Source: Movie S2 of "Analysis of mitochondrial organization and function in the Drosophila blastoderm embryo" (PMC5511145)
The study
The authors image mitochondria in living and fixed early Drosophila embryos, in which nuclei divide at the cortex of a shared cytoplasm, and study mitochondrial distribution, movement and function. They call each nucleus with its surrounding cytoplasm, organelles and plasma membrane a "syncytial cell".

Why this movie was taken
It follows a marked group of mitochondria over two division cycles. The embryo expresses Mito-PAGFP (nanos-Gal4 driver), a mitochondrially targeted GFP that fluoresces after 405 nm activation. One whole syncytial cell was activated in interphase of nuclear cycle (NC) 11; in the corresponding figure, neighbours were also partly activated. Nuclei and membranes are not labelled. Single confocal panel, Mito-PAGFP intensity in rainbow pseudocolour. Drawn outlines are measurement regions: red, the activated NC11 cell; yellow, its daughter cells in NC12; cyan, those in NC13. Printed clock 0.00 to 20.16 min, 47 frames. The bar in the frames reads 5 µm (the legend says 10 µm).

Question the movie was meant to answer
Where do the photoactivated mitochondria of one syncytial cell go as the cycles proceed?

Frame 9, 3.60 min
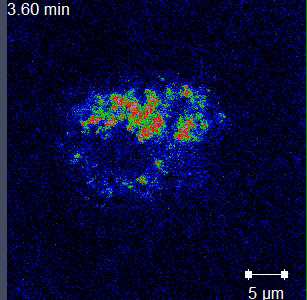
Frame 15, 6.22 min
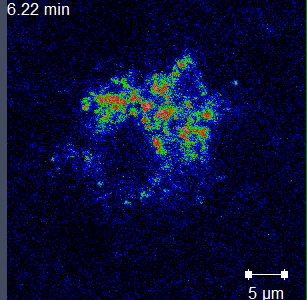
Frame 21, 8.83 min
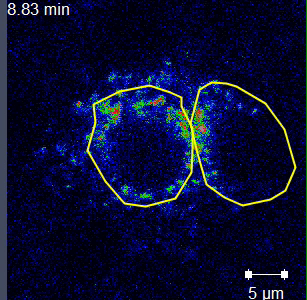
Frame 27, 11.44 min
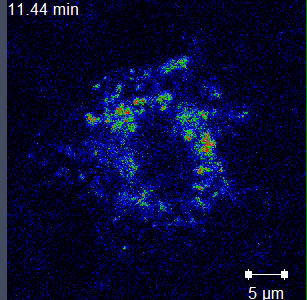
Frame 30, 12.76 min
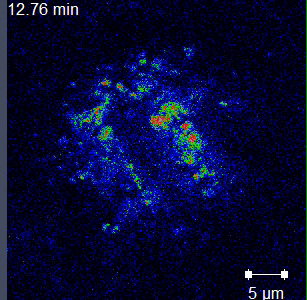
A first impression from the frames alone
Marked signal in the plane rises around each division and falls in between. Seen: after activation has ended, signal rises to a peak near 4.5 min, falls by 8.83 min, and rises again near 14.5 min with the marked area; my notes estimate over 40% each time. Established: bleaching cannot raise signal, and dispersal alone dilutes it. Inference: mitochondria may rise into the section around mitotic exit and sink in interphase, a vertical cycle tied to the nuclear cycle. Periodic focus change, cortical movement, or pH or maturation effects on the fluorophore are alternatives.

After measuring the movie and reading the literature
Marked mitochondria brighten as nuclear divisions end
In one fly embryo, the light from a marked group of mitochondria in one optical slice rose by about a third to a half at the end of two nuclear divisions and fell in between, possibly because the layer of nuclei and mitochondria moves by about one micrometre towards the surface and back.

What could not be tested comes first. Movie S2 is a single slice without nuclear or membrane label, so whether the marked mitochondria moved vertically is inferred. The only photoactivation movie without a completed division, S1, was meant to be flat and is not: its total rises 57% in 3.5 min.

In the syncytial fly embryo nuclei divide in a shallow layer under the surface, with mitochondria around and mostly below them. In S2 the total signal of the marked group goes 579, 860, 613, 844, 496 (x1000) at 2.3, 4.9, 9.7, 14.5 and 20.2 min, with two colour tables agreeing in shape. Saturation is negligible and most background regions do not follow it. The rise therefore occurs at 2 of 2 divisions in one embryo, near telophase to early interphase as judged from the dark spindle and nucleus shapes. S1 weakens the first rise, which may include a post-activation effect. The second comes 12 min after activation, and there area grows by half at unchanged mean intensity, as expected if more mitochondria enter the slice.

Movie S4 shows all mitochondria with side views of one division. The mitochondrial depth centre moves apically 0.6-1.4 um from metaphase to early NC13 interphase and sinks again, and nuclei move apically with it. Because density increases steeply with depth at this level, a vertical shift can raise the signal in a fixed slice. Mitochondria do not gain on the nuclei, so movement of the layer as a whole is a simpler reading than climbing along microtubules.

Several measurements go against a pure vertical shift. Depth-integrated S4 signal rises 8-13% in step. Two of three surface levels also move apically by 4-8 px, leaving whole-stack displacement open. The nuclear-plane rise in S4 is only 17-19%, and S3's 1 um spot fraction dips at anaphase, unlike Fig. 3B.

The source paper covers part of this. Fig. 3B shows apical puncta increasing from metaphase to telophase and returning in interphase, and the text proposes trafficking from below. The S2 experiment was quantified only in interphase, where my totals are similar (703, 639, 646), so its halving claim is not contradicted. What remains is the telophase-linked rise of the marked total and the co-movement with nuclei in one division. Searches found no direct match, but a nuclear 'yo-yo' movement recalled from memory may already cover the nuclear part.

Decisive test: fast z-stacks of Mito-PAGFP with histone and membrane markers, measuring mitochondrial depth relative to nucleus and surface.

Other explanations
(a) Motor-driven climbing relative to nuclei, as the paper proposes for its 1 um result (about 15%). For: nocodazole and kinesin RNAi change apical density. Against as sole cause: between anaphase and early NC13 the nucleus-to-mitochondria distance grows (71.5 to 75.1 px; 69.1 to 76.2 px), so mitochondria do not gain on nuclei. (b) Focus or whole-stack displacement locked to the cycle (about 15%). For: the 20-30% surface levels and nuclei shift the same way in S4; S2 has no depth reference. Against: two rises about 9.5 min apart at matching phase, and the 10% surface level stays put. (c) Fluorophore maturation or other post-activation effect, FIRST rise only (about 25% as contributor). For: in S1, described as interphase NC12, the total rises 555 to 871 (+57%) in 3.5 min, and Fig. 2H reaches about 1.2. Against: Fig. 2F shows no mean rise; S1 mitochondria may also enter the plane as the cell deforms. It cannot explain a rise 12 min after activation. (d) pH or photophysical cycling (about 10%). For: the 8-13% in-step rise of depth-integrated signal in S4. Against: too small alone, and S2 mean within the area is flat while area grows. (e) Unmasked saturation (about 2%): almost no top-of-scale pixels. (f) Spindle exclusion then release at telophase (about 20% as contributor): the midzone fills at each rise, but purely in-plane redistribution would conserve the slice total.

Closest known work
Nearest opened paper: PMC5511145 itself. Same: cell-cycle-dependent apical appearance of mitochondria, basal-to-apical movement proposed. Left as new: the rise of the photoactivated total in S2 near telophase/early interphase, and the measured co-movement with nuclei in S4 (1 division). PMC3813724 (opened with depth and focal-plane search words; one unrelated passage): mitotic waves in the same embryo stage; nothing on depth or mitochondria in what I read. Abstracts only, not opened: PMC4359736 and PMC12839969 (cyclic furrows and apical membrane), PMC10645513 (cortex-driven cytoplasmic flow along the long axis). Lead from memory only: a published 'yo-yo' movement of blastoderm nuclei each cycle; a title search did not find it. If right, the nuclear part is already known.

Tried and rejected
Totals at frames with outlines (1-4, 21-23, 43-47) were inflated and redone. Saturation rejected; a gain change is unlikely from background regions. S1 as a clean no-division control rejected because it rises 57%. S3 as an independent repeat rejected. My earlier statements that the S4 surface is fixed and that integrated signal does not cycle were too strong and are withdrawn. Searches gave no direct match.

